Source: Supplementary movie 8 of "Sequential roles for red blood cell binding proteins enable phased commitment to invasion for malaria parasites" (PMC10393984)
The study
The authors film live Plasmodium knowlesi, a zoonotic malaria parasite with relatively large, clearly polarised merozoites, to study how merozoites released from schizonts (egress) invade red blood cells. They use fluorescent tagging, conditional knockout and blocking antibodies to examine two red-cell-binding proteins, NBPXa and DBPα. DBPα binds the Duffy antigen receptor (DARC).

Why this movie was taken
It follows DBPα tagged at its C-terminus with mNeonGreen (green) in live merozoites after egress. Left panel: transmitted light with the green channel overlaid; right panel: green channel alone. The printed clock runs from 000 to 284 sec; the methods give about 1 frame per second, at 37 °C. Scale bar 5 µm. The exact interval between egress and time 0 is not stated. The paper cites the movie for merozoites not contacting red cells, but the caption does not state the conditions, and the other cells in view are not identified.

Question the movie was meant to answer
Where is the DBPα signal in merozoites after egress, and does its distribution change over time or as merozoites move?

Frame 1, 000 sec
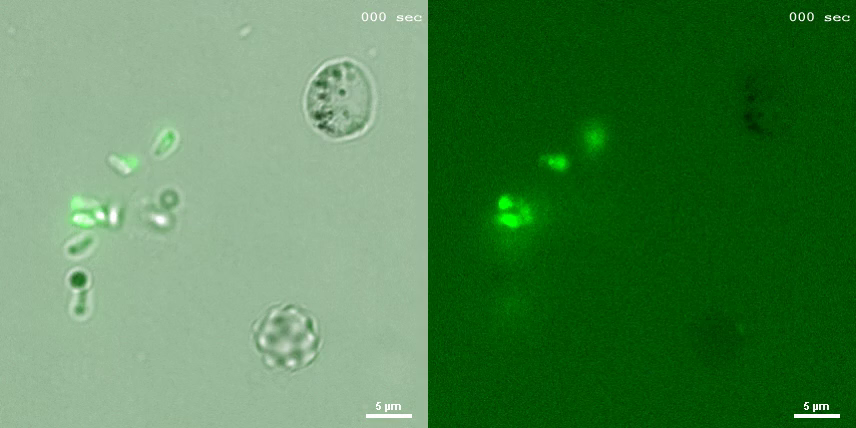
These are free Plasmodium knowlesi merozoites, elongated, polarised cells that must find and enter a red cell after leaving the schizont. At a merozoite's apical end sit the micronemes, secretory organelles that in malaria parasites store invasion ligands and release them onto the surface around egress and invasion. DBPα is one such ligand: its extracellular region binds DARC on the red cell, while the C-terminal mNeonGreen should lie on the cytoplasmic side of the membrane. The tag therefore reports where the protein sits, but a bright apical spot alone cannot separate stored from secreted protein. The movie asks whether this pool stays at one end, spreads or shifts as merozoites move.

Egress has already happened: several merozoites lie separately, with others still clustered, and none touches the two larger cells nearby. One of those is spiky, probably a crenated red cell; the other contains dark granules and is unidentified. DBPα is already uneven in at least one merozoite beside the cluster, which is bright toward one end with a fainter extension toward the other. That fits an apical pool, though the apex cannot be identified yet. Clustered merozoites overlap, and the faint, diffuse ones are probably out of focus, so their brightness says little about DBPα content.

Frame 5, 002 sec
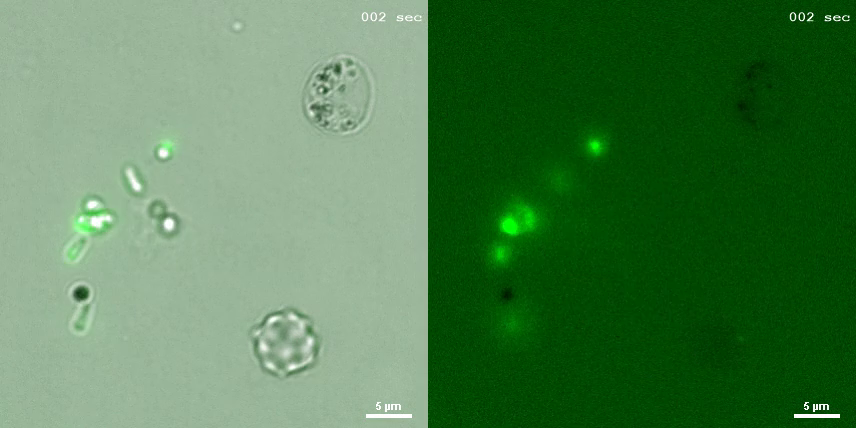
The merozoites are turning and tilting rather than visibly redistributing DBPα. The outermost one goes from a rod to nearly end-on within about two seconds, and its diffuse DBPα signal condenses into a compact spot. Its neighbour, which showed the bright end earlier, swings to a new angle and fades to a blur, while the merozoite just below the cluster brightens. Opposite changes in sister cells, this quickly, point to tilt and focus rather than protein made, lost or secreted. The compact spot fits a pool at one end, but an end-on view would also stack signal spread along the cell.

For micrometre-sized rods in fluid at 37 °C, passive tumbling could explain this. Gliding is known in Plasmodium merozoites, but no directed path shows here, and none has reached a large cell. The dark round body beside the lowest merozoite also lacks DBPα signal; it is probably the haemozoin-filled residual body left by egress.

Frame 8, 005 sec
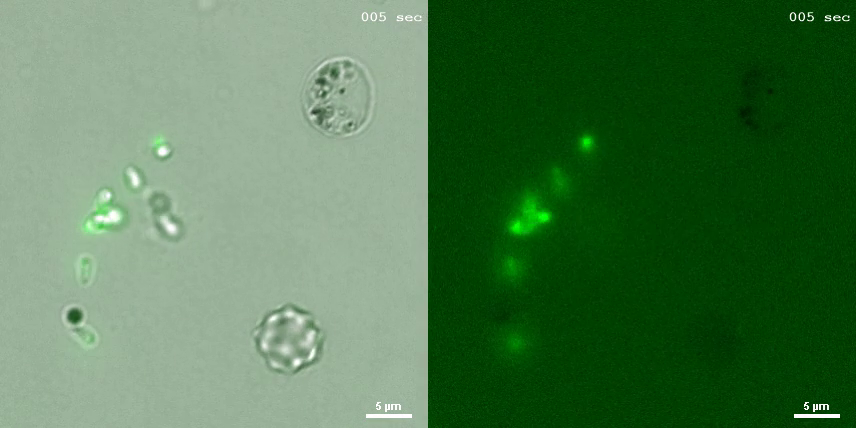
The merozoites keep tumbling, and one now gives a clearer view of DBPα polarity. At about 3 seconds the merozoite just below the cluster lies lengthwise, with DBPα in a compact spot at one end and only a faint tail along its body. The end-on stacking raised earlier cannot easily explain that, so this cell probably holds most of its DBPα at one pole, most likely the apex. By 5 seconds the spot has blurred as the cell swings and drifts away. Tilt or defocus is likelier than secretion, because its signal has already varied with orientation.

The clustered merozoites are also rearranging: their ring of patches becomes separate bright spots joined by fainter signal, as expected if each carries its own polar pool, though overlap prevents matching spots to cells.

The lowest merozoite and the probable residual body move together by about 2–3 µm, perhaps adhering. The merozoite above drifts similarly, so fluid flow could carry all three, without active gliding.

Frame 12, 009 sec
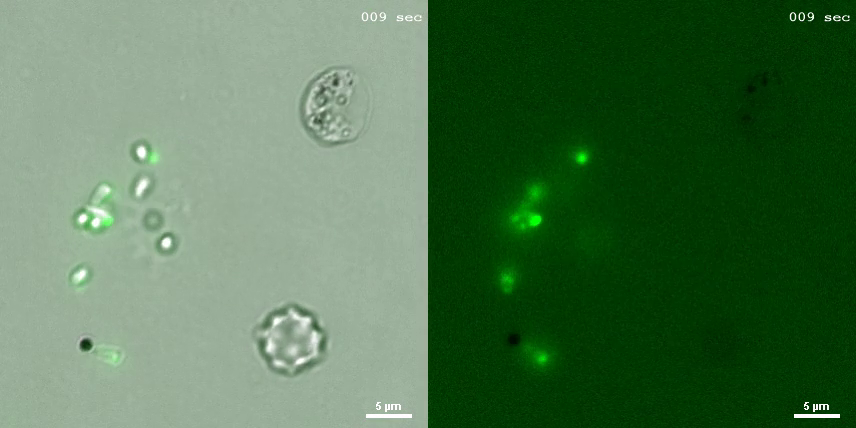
The merozoite travelling with the probable residual body now shows DBPα as a compact spot at the end facing away from it, with a fainter trail leading back along the cell. Plasmodium merozoites are known to bud with their apices outward from the residual body, so if this is a leftover basal connection, the spot marks the apex. Adhesion looks likelier than before, because the two stay paired while moving another 3 µm or so. The spot sharpens just as the dark body and the large cells change appearance together, so a focus change, rather than DBPα gathering, probably revealed it.

The outermost merozoite's DBPα spot nearly vanishes into a broad blur at about 7 seconds, then returns by 9 seconds. Such quick recovery argues against secretion or loss and fits an intact pool tumbling out of focus and back. The merozoite below the cluster goes from one spot to a broader, uneven patch, probably for the same reason. Several small spots in the cluster still suggest separate pools, and no merozoite touches a large cell.

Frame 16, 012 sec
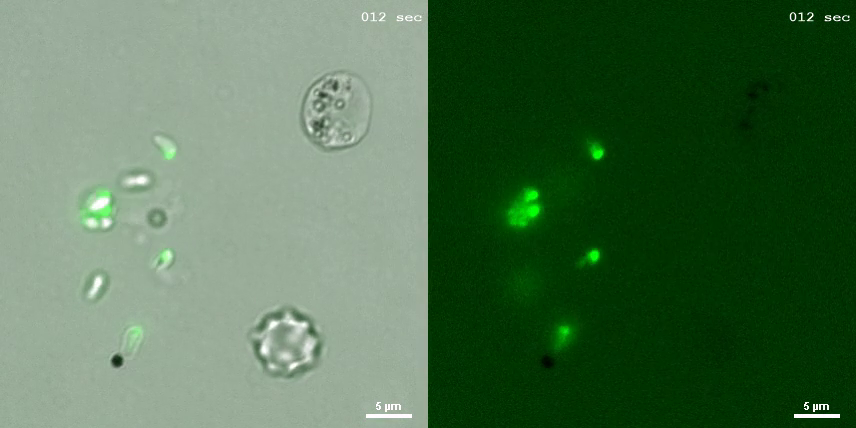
The merozoites keep DBPα concentrated at one pole as they turn, most clearly in the one paired with the probable residual body. The pair swings through roughly a right angle in 3 seconds, yet the DBPα-rich end stays on the far side. That strengthens the case for a physical attachment and for a pool fixed within the cell, probably at the apex.

The merozoite on the side of the group nearer the large cells, which had almost no detectable signal, now shows a sharp DBPα spot with a short tail along its body. Meanwhile, the one below the cluster fades to haze. These opposite changes track focus, so the dim cells probably carry similar pools. The outermost merozoite also turns side-on, with DBPα at one end of a gently curved, weakly labelled body.

The upper merozoite of the cluster folds in against its sisters, whose several spots persist. No merozoite touches a large cell, so this polarity needs no visible red-cell contact.

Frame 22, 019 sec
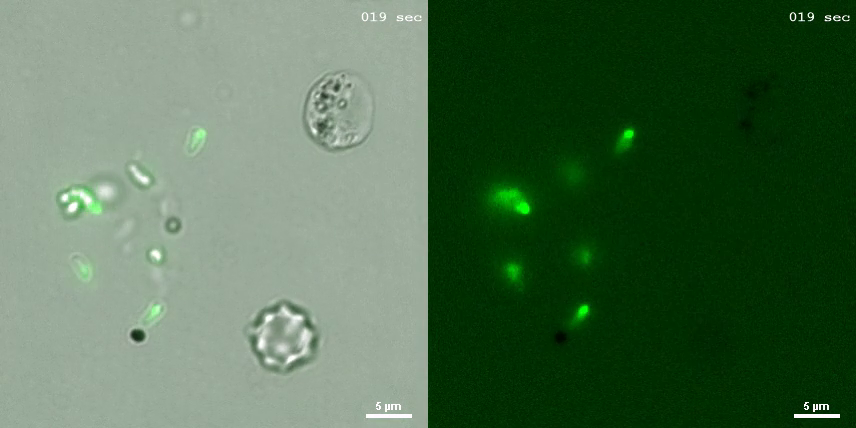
The merozoites keep DBPα at one pole, and the outermost one may now be moving with that pole in front. From 15 to 19 seconds it travels roughly 4 µm, with the DBPα-rich end mostly ahead and turning as its path turns. P. knowlesi merozoites are known to glide at an average of 1.1 µm per second, with the apex at the broader end (PMC13212327), so this hints at active motility and at an apical pool. The merozoite attached to the probable residual body also advances DBPα end first, with the dark body trailing. Merozoites and debris move in different directions, which weakens uniform flow as an explanation, but local currents remain possible.

The merozoite below the cluster supports the earlier prediction: from haze, it regains a sharp polar spot by 15 seconds, then blurs again by 19, while the one nearer the large cells fades and stays dim. Within the cluster, spots at opposite ends come and go with focus. I see no lasting spread of DBPα and no red-cell contact.

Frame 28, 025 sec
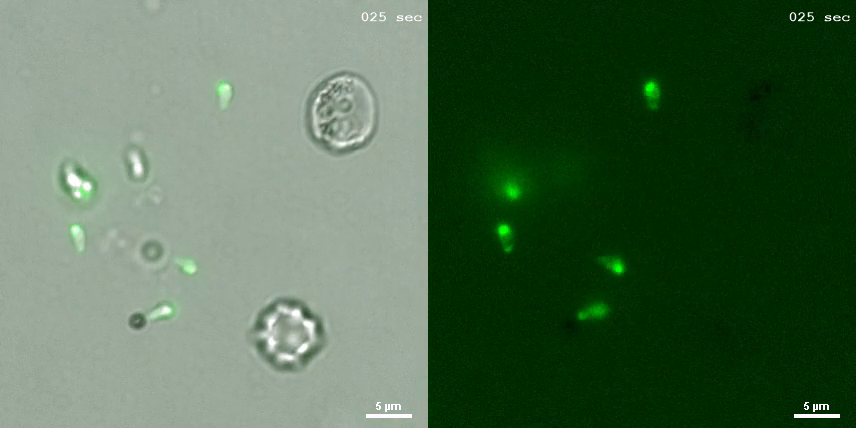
The merozoites now reveal a second, weaker component of DBPα: besides the polar pool, several carry signal along the body margins, with a small rear patch. In the outermost merozoite at about 22 seconds, the margins appear brighter than the middle, which would fit DBPα in or near the plasma membrane, perhaps already partly secreted. Cytoplasmic signal excluded by the nucleus could look similar. The pattern sharpens in several cells as the dark body and large cells change focus, so it may have been present earlier; the "faint tail" I described probably underestimated it.

The outermost merozoite travels about 5–6 µm in 6 seconds, DBPα-rich pole first, strengthening the case for apical-first gliding. The one nearer the large cells also advances with its bright pole ahead. The attached merozoite instead pivots around the residual body, its signal becoming more even, though tilt could explain that. None contacts a large cell, so neither component requires visible contact.

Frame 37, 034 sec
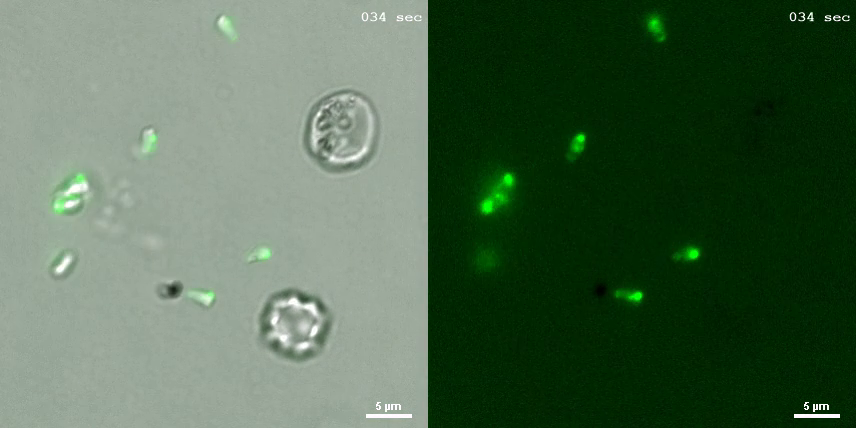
The merozoites continue to move with the DBPα-rich pole in front. The outermost travels about 7 µm and the one nearer the spiky cell about 8 µm in 9 seconds, along different headings, while the granular cell shifts only about 2 µm another way. This makes apical-first gliding likelier than uniform flow.

The attached merozoite pulls ahead, its dark companion following until the latter meets a second round body near 30 seconds. The merozoite then mostly pivots, and a narrow gap opens between it and the dark body, perhaps spanned by a thin tether or the start of detachment. Its polar DBPα spot has returned, so the evenness at 25 seconds was probably tilt.

DBPα also resolves in the previously dim merozoite above the cluster, as a polar spot with weaker signal along the body, while the one below blurs out of focus. The two-component pattern thus recurs across cells. I see no progressive redistribution and no red-cell contact.

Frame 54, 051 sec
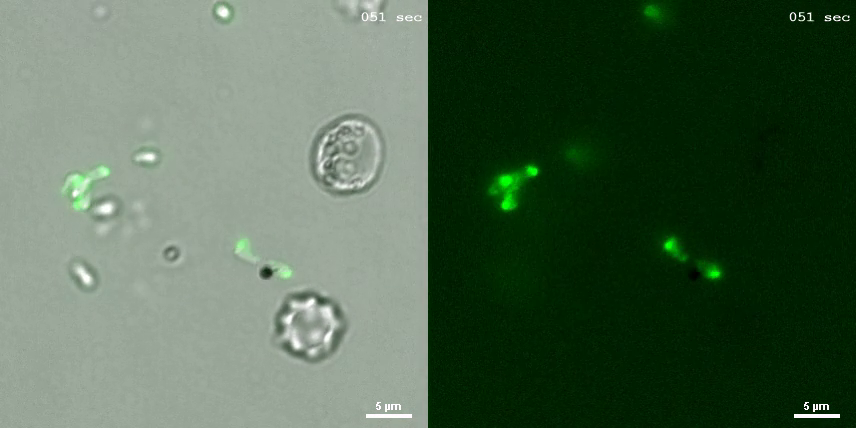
The attached merozoite still tows the probable residual body: the dark body moves about 10 µm while the second round body, now separated from it, stays nearly in place. That supports physical attachment and active pulling over bulk flow, and weakens the detachment I suggested at 34 seconds. Near 39 seconds it meets the merozoite by the spiky cell; their signals overlap, so I cannot be sure which is which afterwards. By 45 seconds they lie roughly tail to tail beside the dark body, with DBPα-rich ends pointing away from each other. They travel little from then on, perhaps because they adhere basally and pull in opposite directions.

The cluster also opens, and by 51 seconds at least three DBPα spots sit at its outer ends, joined by weaker signal inward, as expected for merozoites held by their bases with apices outward.

The merozoite above the cluster regains its spot at 42 seconds, then blurs with focus. Even contact between merozoites brings no visible lasting spread of DBPα, and none clearly touches a large cell.

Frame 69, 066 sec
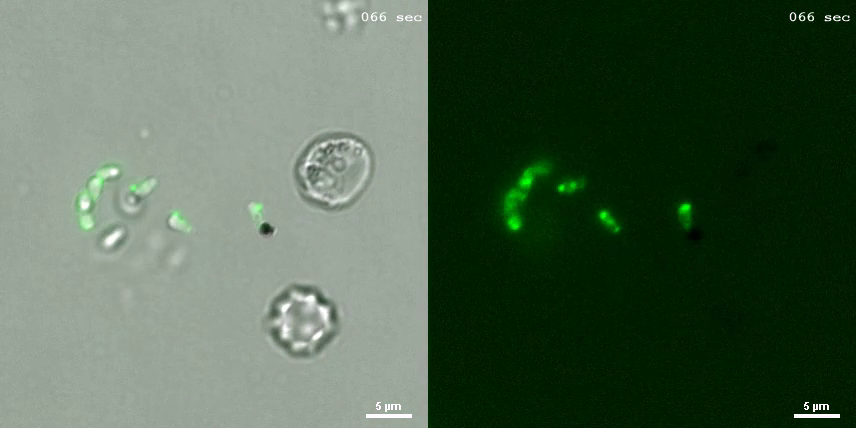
The two merozoites flanking the probable residual body were probably pulling on it from opposite sides, and the tie to one has now given way. From 51 to 54 seconds the dark body shifts about 4 µm toward the merozoite on the cluster side, dragging the other merozoite backward. The three then stall in a line until 58 seconds, with DBPα-rich poles pointing outward. In this stretch a small dark granule lies between the dark body and the merozoite being dragged, perhaps marking a thin link. By 61 seconds the dark body has sprung back toward that merozoite, which turns and tows it DBPα end first, while its former partner moves slowly away, also DBPα end first. No tether resolves on the partner's side, but flow alone would not easily explain this sequence.

The freed merozoite still shows a bright front pool and a small rear spot, so release brings no visible redistribution of DBPα. The cluster strings into a curved chain with several spots and marginal signal, while a merozoite coming into focus beside it has more than one spot, so a single polar cap is not universal. The outermost merozoite leaves view. None clearly touches a large cell.

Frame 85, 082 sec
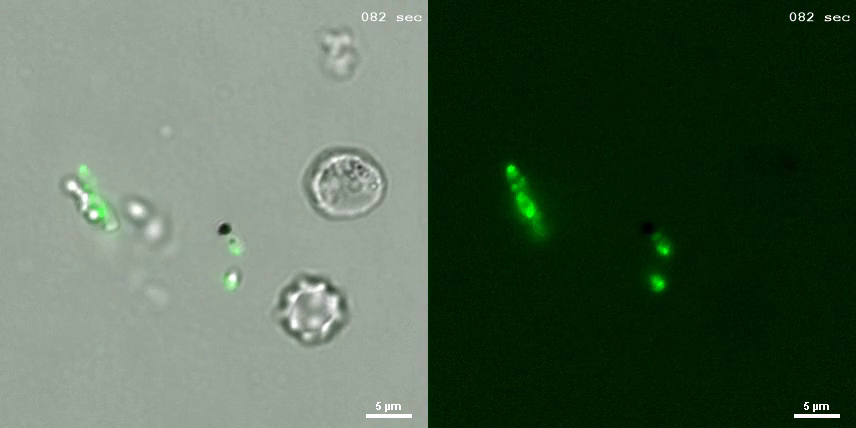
The two merozoites that had been flanking the probable residual body each make a U-turn led by the DBPα-rich pole, so that pool keeps its place while the cell steers. The freed merozoite swings round by 71 seconds, covers about 5–6 µm in the next 3 seconds with that pole in front, then slows. The attached one first heads away, then doubles back with the dark body behind it, ending about 4 µm from its former partner. Both turn in the same sense, perhaps from a chirality in gliding, though two cells cannot exclude a local eddy.

The neighbouring merozoite joins the cluster by about 74 seconds, and the chain folds into a clump by 77, then narrows, probably through adhesion between moving cells. A dim rod at its lower end gains DBPα signal between 69 and 71 seconds, too fast for new protein and fitting refocus. Marginal signal recurs in the attached cell at 79 seconds without the polar pool being lost for good. None touches a large cell.

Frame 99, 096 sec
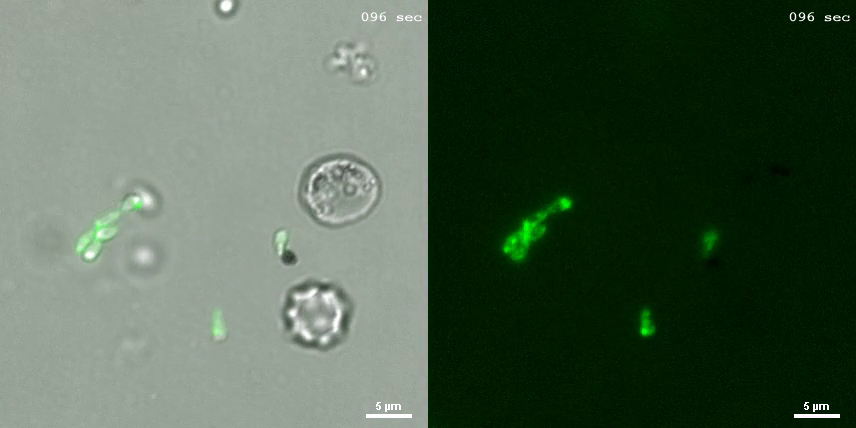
The merozoites keep steering with the DBPα-rich pole outward or ahead, while weaker marginal DBPα becomes clearer. The freed cell travels roughly 5 µm, mostly with that pole in front. Near 94 seconds its bright end seems to swap, but by 96 the pool is back at the leading end with extra puncta, so tilt or focus is likelier than relocation.

The attached merozoite turns through more than a right angle by 91 seconds, swinging the probable residual body around its rear while DBPα stays concentrated opposite it. Afterwards the pair shifts sideways, the dark body moving most, so pivoting or drift explains this stretch better than apical-first gliding.

The cluster compacts, then opens into a chain, with one DBPα spot at the outward tip of a thin extension, perhaps a merozoite pulling away from its sisters. Outlines around darker centres now recur here and in the attached cell. They fit DBPα near the membrane alongside the polar pool, though they do not establish new secretion. No red-cell contact occurs.

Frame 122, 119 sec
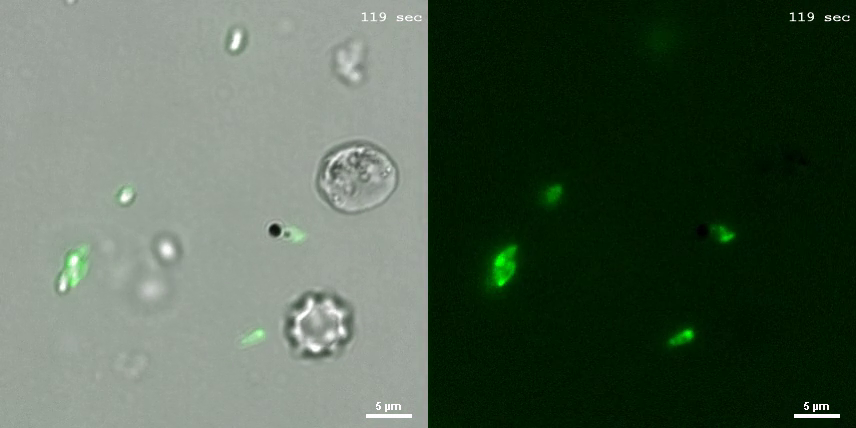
The merozoite at the tip of the cluster's extension does pull away, as suspected at 96 seconds. It is separate by 104 seconds, with DBPα concentrated at its outward end and a weaker rear patch facing its sisters. This fits basal adhesion giving way under apical-first pulling, though it then travels little and blurs with focus by 119 seconds. The remaining cluster folds up, keeping outlines around darker centres and a few brighter spots.

The freed merozoite near the spiky cell creeps forward, turns through more than a right angle after 111 seconds, and ends about 2–3 µm from that cell with its DBPα-rich end toward it. One approach could be chance.

The attached merozoite turns briefly end-on, then holds its DBPα pool away from the residual body; the small dark granule again lies in the gap, as it did at 52–59 seconds, supporting a lasting tether. A rod farther off shows DBPα only once it focuses at 111 seconds, so some unlabelled-looking bodies are probably defocused merozoites. No merozoite clearly touches a large cell, and polarity persists.

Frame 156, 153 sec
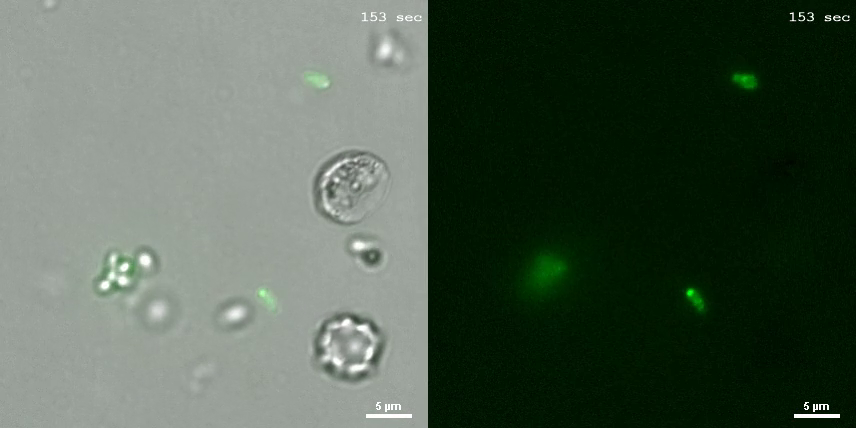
The merozoite near the spiky cell approaches without engaging it, so the orientation I noted at 119 seconds did not lead to contact. It stands nearly end-on from 125 to 130 seconds, again points its DBPα-rich end toward that cell at 142, then moves about 4–5 µm alongside or away by 147, bright pole leading. By 153 it has one strong polar spot plus weaker puncta along its body. That spot region still holds about 36% of the cell's DBPα signal, against 39% at 47–67 seconds, so any spreading is slight so far.

The merozoite that pulled free of the cluster turns, carrying two unequal DBPα patches, and lies against or beside its sisters again by 153, so separation is reversible. The cluster gathers into a rosette whose DBPα blurs into haze; the attached merozoite's signal also vanishes as its residual body loses focus. Neither is evidence of shedding, because the in-focus merozoites stay bright.

The farther rod shows several puncta once focused and travels roughly 10 µm, though the spiky cell shifts about 4 µm too, so drift contributes. I see no red-cell contact.

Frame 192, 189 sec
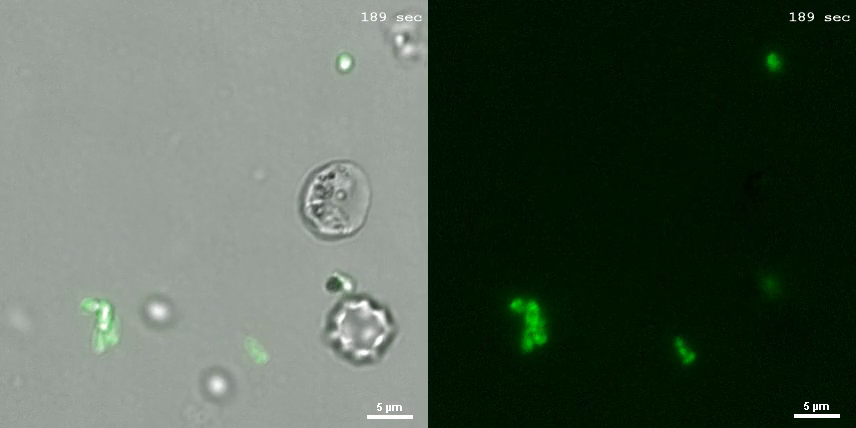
The clustered merozoites have kept their DBPα, as I inferred at 153 seconds: haze gives way to sharp signal from 171 to 177 seconds as they refocus. They now show outlines around darker centres and several bright patches rather than one compact spot per cell. The farther rod likewise nearly vanishes at 183 seconds and returns, almost end-on, by 189.

The free merozoite makes a slow U-turn at roughly 0.4 µm per second, mostly with its brighter end leading, then stalls. Its DBPα is spreading within the cell: the dominant spot gives way to several puncta of more similar strength, and the brightest spot region now holds about 30% of the signal instead of 36%, although the cell is as sharply focused as before. The broad leading end stays brightest. Tilt may contribute, but some DBPα reaching the surface and being carried rearward, as is known for apicomplexan gliding adhesins, would also produce this.

The attached merozoite pivots around the residual body, its DBPα spot on the far side at 177 seconds. The pair ends very close to the spiky cell, which has itself drifted nearer, but I see no clear apical contact or deformation.

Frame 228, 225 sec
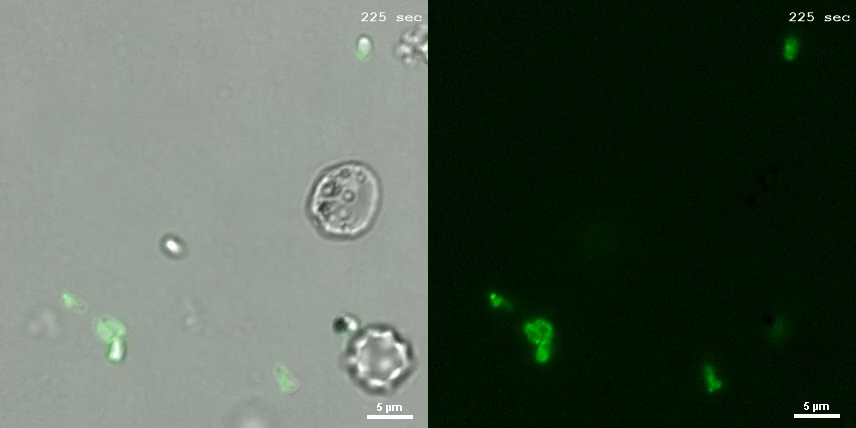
The clustered merozoites are still trying to separate: the hooked cluster stretches into a chain by 195 seconds, holds until 219, and by 225 its outermost cell is apart, with DBPα brightest at its outward end and a faint trail toward its sisters. As at 104 seconds, basal adhesion yielding to an outward pull is likely. The remaining cells show clear DBPα outlines around dark centres, supporting a membrane-associated or peripheral component.

The free merozoite keeps several DBPα puncta rather than regaining one dominant spot. Its brightest spot region holds only about 27% of the signal for the whole interval, too steadily for tilt alone, so redistribution is now likely. Its roughly 4 µm shift nearly matches the spiky cell's drift and says little about gliding.

The attached merozoite pivots repeatedly around the residual body and ends against or just above the spiky cell, its DBPα blurred; no deformation suggests engagement.

A pale, round, seemingly unlabelled body sharpens into a rod and moves about 7 µm the other way. DBPα lights up along it at 217 seconds and as a compact spot at 222, each time for about a second, so it is another defocused merozoite, and some round bodies have been misread as debris.

